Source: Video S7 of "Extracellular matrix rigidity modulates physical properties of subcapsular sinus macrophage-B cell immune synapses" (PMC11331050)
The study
The authors culture subcapsular sinus macrophages (SSMs) from mouse lymph nodes, load them with fluorescent immune complexes (ICs, antibody-based multivalent antigens), and examine how the cells display ICs on their surface and what part the actin cytoskeleton plays in this.

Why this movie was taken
It is part of the basic description of ICs on live, untreated SSMs. The cell expresses LifeAct-GFP, which binds F-actin, and carries Cy3B-labelled ICs, added at low density so that single complexes can be detected. Left panel: LifeAct-GFP; right panel: ICs, as labelled. Both are shown in inverted grey, so darker means more signal; the panels are taken to show the same area. Raw wide-field epifluorescence, one plane focused on the dorsal membrane, 37°C, 20 frames per second, 0 to 14.95 s on the printed clock. Pixel size 110 nm; no scale bar in the frames shown.

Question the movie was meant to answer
How do ICs and F-actin behave over time on the dorsal surface, and is there any relation between the two?

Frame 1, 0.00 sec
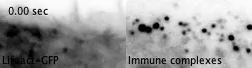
In the lymph node, a subcapsular sinus macrophage sits at the lymph-facing border, where it captures antigen and, being poorly phagocytic, displays much of it for B cells to collect rather than degrading it (PMC3365896); the cell here is in culture. Fc and complement receptors are the likely tethers for the antibody-containing immune complexes (ICs). Beneath the membrane, cortical F-actin could confine these receptors, carry them along or leave them free to diffuse, and could also drive uptake or build protrusions that display antigen. The movie tests this by following ICs and LifeAct-labelled F-actin together on an untreated cell, fast enough to catch movement of single complexes.

At the start, the macrophage has an uneven actin cortex: F-actin is concentrated in patches on one side of the cell and thinner elsewhere, and faint, narrow processes, probably filopodia or retraction fibres, extend past the margin. The cell carries a few dozen separate ICs, from faint puncta to very bright spots that are probably clusters or larger complexes. The brightest group lies near the actin-rich region, but many ICs sit over weaker actin, so no consistent pairing is evident. Deeper in the cell, a compact actin punctum lies about half a micrometre from a fainter IC. One frame cannot show whether any IC is mobile, tethered or already internalised, and wide-field blur mixes in actin from deeper in the cell.

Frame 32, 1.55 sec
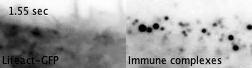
The macrophage holds its ICs in at least two states, most nearly fixed and a few mobile. The large complexes barely shift over 1.55 s, so they are probably held by many receptor bonds or confined, whereas one bright IC near the edge of the view starts moving sideways at about 0.5 s and has left the field by about 0.8 s. Its disappearance is therefore an exit, not evidence of uptake.

F-actin remodels over the same second and a half: the outermost of the two dense patches disperses while its neighbour persists. The large ICs near them stay put, so these patches are not simply carrying them.

Deeper in the cell, a small actin punctum and a fainter IC shift together in the same direction, faster in the first 0.6 s, with the actin about half a micrometre behind as it fades. The actin sits on the trailing side, as a comet on an IC-bearing vesicle would, but tethering of the IC to a moving cortical focus would look similar, and one short run cannot decide.

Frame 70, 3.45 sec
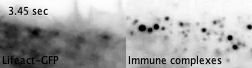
The macrophage now builds new F-actin foci within about a second. A broad patch begins to gather in the mid-cell cortex at about 2.2 s, and a second focus nearer the far end condenses out of diffuse actin by 2.8 s. Both persist to 3.45 s, alongside the older dense patch. Local assembly or contraction of existing filaments could produce this.

The second focus forms almost exactly where a large IC already sits. Receptor clustering could trigger such assembly, but the IC neither brightens nor leaves with it, and the mid-cell patch forms beside rather than under its nearest bright ICs. The overlap may therefore be chance.

The large ICs shift only slightly, while fainter ones change position around them, supporting a mostly tethered population with a mobile minority. The deeper actin–IC pair stays together: the dimming actin punctum catches up with the IC until the two overlap at about 2.6 to 3.0 s, then re-intensifies as the IC turns back and edges past it, leaving the actin about 0.2 µm behind. The actin has changed side with the IC's direction, which keeps a trailing, comet-like focus possible and makes chance proximity less likely.

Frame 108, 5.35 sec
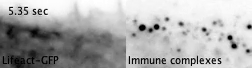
The macrophage turns its actin foci over while most bright ICs hold position. The far focus that formed over a large IC spreads and fades by about 4.4 s, returning to the modest local enrichment present before it formed. The IC neither moves nor visibly responds, so it does not need the strong focus to stay put, though some actin remains under it. The mid-cell patch also blurs. Meanwhile F-actin gathers again near the opposite end: the old dense patch strengthens by 4.7 s, then draws out into a band along the margin by 5.35 s as its outer neighbour darkens. Assembly, contraction or cortical flow could do this; the large ICs there are not swept along.

Tethering is not absolute. One of the paired large ICs edges toward its stationary partner, mostly after 4.7 s. A bright IC enters from beyond the view at about 4.7 s, where another left at about 0.8 s, so it may be the same complex returning. It moves inward at close to 1 µm/s with almost every step forward, more like transport than free diffusion, and no distinct actin focus accompanies it.

The deeper faint IC still keeps company with its actin punctum: both jump about half a micrometre the same way between 5.0 and 5.4 s. Such a shared jump is hard to attribute to chance and points to a physical link or a common carrier.

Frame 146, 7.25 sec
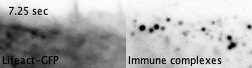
The mobile IC that entered from beyond the view now travels to one of the paired large ICs and probably passes around it without being captured. It advances at roughly 1.5 µm/s until about 5.7 s, slows beside the large complex, overlaps it at 6.6 s and lies on its other side by 7.25 s. The large complex moves only slightly, so a mobile and a tethered IC can share nearly the same membrane patch, unless one of them lies beneath the surface. Overlap blurs their identities, however, and the large IC, briefly lobed at 5.65 s, may contain more than one complex. The fast approach, with nearly every step forward, fits directed transport better than diffusion. F-actin is not enriched at the IC as it approaches: a punctum flickers nearby from about 5.4 to 5.9 s without following it, and local actin rises only around 7 s where the IC emerges past the large complex.

Meanwhile the macrophage's dense actin patches weaken, leaving a narrow band along the margin, and broad mid-cell actin gathers again by about 6.95 s. The large ICs near the band hold still, further evidence against their being carried by this remodelling. The deeper faint IC stays within about half a micrometre of its actin punctum. Some fainter ICs dim, perhaps through bleaching or defocus, so uptake cannot be inferred.

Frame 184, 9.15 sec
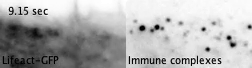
The mobile IC breaks clear of the large complex and continues deeper over the cell, so it was not stably captured, though an exchange of material during overlap cannot be excluded. It covers about 2.5 µm in 1.9 s, nearly pausing between about 8.1 and 8.5 s, then running at close to 1.8 µm/s in much the same direction. Almost every step goes forward, which is far more persistent than free diffusion of a receptor-bound IC. Runs broken by pauses resemble motor-driven endosomes, known from other work to move in a stop-and-go way (PMC9845747), but no microtubule or membrane marker tests this here. A small actin punctum peaks just behind the IC at 7.9 s and is gone by about 8.1 s, while the IC keeps moving, so sustained propulsion by that focus is unlikely. The IC's dimming and recovery probably reflect a change of height relative to focus.

Elsewhere, the deeper faint IC and its actin punctum run together once more, shifting toward the actin-rich side from about 8.4 to 9.0 s with the actin again on the trailing side. The cell thus shows one IC moving with an actin focus and another moving without a lasting one.

Meanwhile the macrophage's narrow marginal actin band thickens into separate dense patches, most clearly from 8.5 s, as mid-cell actin disperses. The large ICs still hold position through this turnover.

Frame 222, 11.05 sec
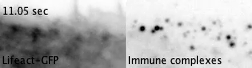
The mobile IC keeps travelling across the macrophage in one direction, now on an almost straight path roughly parallel to the cell margin. It makes small forward advances throughout, without reversing, and its dimming at 10.4 s and recovery by 10.75 s again suggest changes of height. Such persistence strengthens the case for directed motion, perhaps on a vesicle or coupled to cortical flow, over free diffusion; a single track cannot decide. Broad actin gathers near its path by 10.75 s, but the IC was already moving this way, so that patch did not start the motion.

Meanwhile the cortical actin keeps remodelling. One marginal patch condenses by 10.1 s, then stretches inward, and foci sharpen toward the far end from 10.4 s. One lies again near a large IC where a focus formed earlier. This recurrence makes pure chance less certain, but the IC barely moves, as do the other large ICs, so its tethering still outlasts individual actin foci.

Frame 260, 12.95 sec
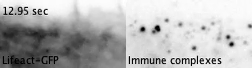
The macrophage brings two neighbouring ICs together while the actin cortex beneath them rearranges. A small satellite IC closes on its large, nearly stationary neighbour, until by about 12.3 s the two look like one lobed spot. Shared receptors could hold such a cluster, but spots this close cannot be resolved, so the satellite may only be passing, as the mobile IC did earlier.

Close by, the inward-stretched actin patch shortens and spreads sideways into a dense marginal band, strongest at about 12.3 to 12.65 s, as its outer neighbour disperses. The band then thins by 12.95 s. The satellite moves opposite to the band's spread, so simple carriage by that actin is unlikely, though pulling by contraction is possible.

The mobile IC, still followed without a break, stops its run abruptly at about 11.1 s. It then hovers in place and drifts about 0.25 µm back the way it came by 12.95 s, several times slower than before. Local F-actin becomes denser under it after it halts, whereas it had run over actin no denser than its surroundings. Capture by the cortex could explain this switch, but it may also have halted at the end of a track where actin happened to gather. The other large ICs still hold position.

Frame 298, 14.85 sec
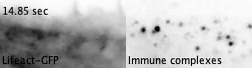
The macrophage moves some ICs in opposite directions at once, which argues against a single cortical flow carrying them. The mid-cell IC that had crossed the cell stalls until about 13.9 s, then creeps about 0.3 µm further back along its earlier path, away from the actin-rich end. Denser local actin lies beneath it during the stall. Meanwhile the deeper faint IC runs more than a micrometre toward the actin-rich end, fastest from 13.8 to 14.1 s. An actin punctum lies just behind it before the run and again from about 14.2 s, though the two are hard to pair during the fastest steps. This is the IC that has kept an actin neighbour for most of the movie, so its movement is the clearest sign of coupling to F-actin.

The satellite IC is no longer separable from its large neighbour after about 13.6 s, making a shared tether or barrier more likely than simple passing, though fusion cannot be shown.

F-actin keeps reorganising without displacing the large ICs. The marginal band breaks into dense patches and opens into a loop by 14.85 s, while actin thins between the mid-cell and far-end patches. An intense actin punctum flares about half a micrometre from a large IC at 14.25 s, peaks within 0.2 s and largely fades by 14.85 s, where a weaker one flickered at 7.9 s. It could be a repeated assembly burst or a structure crossing focus; the IC shows no clear response.

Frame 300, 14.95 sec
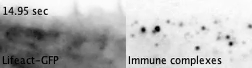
The macrophage keeps its large ICs in place over this last 0.1 s, and the satellite IC remains merged with its large neighbour at this resolution. The interval is too short to distinguish stable tethering from slow movement. The formerly mobile IC at mid-cell also barely shifts. The faint IC that has just run toward the actin-rich end, now just deeper than the large ICs there, edges back toward mid-cell in two small steps, which could be a pause in its run or partly localisation error.

The actin loop at the margin loses some definition as its inner arm becomes a more compact dense patch and its outer arm weakens slightly. Local filament rearrangement or a small focus change could explain this; the nearby large ICs do not respond.

Across the 15 s, F-actin reorganises within about a second while most bright ICs stay put, so they do not simply follow visible actin patches. One faint IC is the exception, moving repeatedly with an actin punctum close by. Without actin perturbation, this cannot show whether actin drives that movement, whether a finer cortical mesh holds the others, or whether the mobile ICs are surface-bound or vesicular.

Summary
Subcapsular sinus macrophages hold antigen for B cells, and on this cell ICs sit over a cortex of constantly rearranging F-actin. Actin patches disperse by 1.55 s, new mid-cell and far-end foci form by 2.8 s, and a marginal band gathers and breaks up repeatedly, ending as a loop near 14.85 s. Most bright ICs keep their places from second to second, probably through multivalent receptor binding, and outlast individual foci. They are not strictly fixed: over 15 s the large ones creep about 0.1 to 0.8 µm and some neighbours converge.

A few ICs are mobile. One leaves by about 0.8 s; another, possibly the same complex, enters at the same place at about 4.7 s. It passes a large IC by 7.25 s, crosses some 6.5 µm of the cell at about 1 µm/s, stops at about 11.1 s, and by 14.95 s has drifted 0.6 µm back the way it came. Its run is too persistent for free diffusion; its later hovering fits confinement. A second, fainter IC deeper in the cell moves to and fro with a small actin punctum beside or behind it. General IC dimming probably reflects bleaching or defocus.

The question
The movie answers this partly. It clearly shows slowly creeping, mostly bright ICs and a mobile minority over actin that reorganises within about a second. It shows no one-to-one rule: some large ICs lie over locally dense actin throughout, others do not, and none is displaced when patches form or fade. The far-end focus, for example, overlaps a large IC at 3.45 s and fades by about 4.4 s without moving it.

There is, however, a clear relation for one IC. For the first 9 s the faint, deeper IC and its actin punctum stay within about half a micrometre, drift, turn and jump together (0 to 0.6, 5.0 to 5.4 and 8.4 to 9.0 s), often with the actin on the trailing side. The pairing is probably resumed later and in the final run near 14 s. The fast mobile IC has no lasting actin focus while running, but sits over denser actin once stalled, which may be coincidence. Association is therefore selective, and wide-field imaging without perturbing actin cannot show causation, resolve a fine cortical mesh or separate surface from internal ICs.

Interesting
1. The faint IC and actin punctum that travel together could be a vesicle pushed by a small actin comet, or surface receptors tethered to a moving actin structure. Confidence is high for shared movement in the first 9 s, moderate later, low for mechanism. Surface quenching or acid stripping, with Arp2/3 inhibition or latrunculin, would test it.

2. The mobile IC runs in one direction, stops and drifts back. It could be inside a vesicle on microtubules, as endosomes are known to move with stops and reversals (PMC9845747), then be caught by cortical actin; or it could be bound to a moving membrane structure. Confidence is high for the run and reversal, low for mechanism. Nocodazole and latrunculin would separate the possibilities.

3. Several ICs gather: one beside a large complex at 0.00 s creeps about half a micrometre to another by 12.95 s, a satellite merges with that same complex from the other side, and a separate large pair closes from about 1.3 to 0.8 µm. Receptor clustering or local contraction could build denser displays for B cells. Confidence is high for the approach, low for the cause. Monovalent controls, receptor blockade and myosin inhibition would test it.

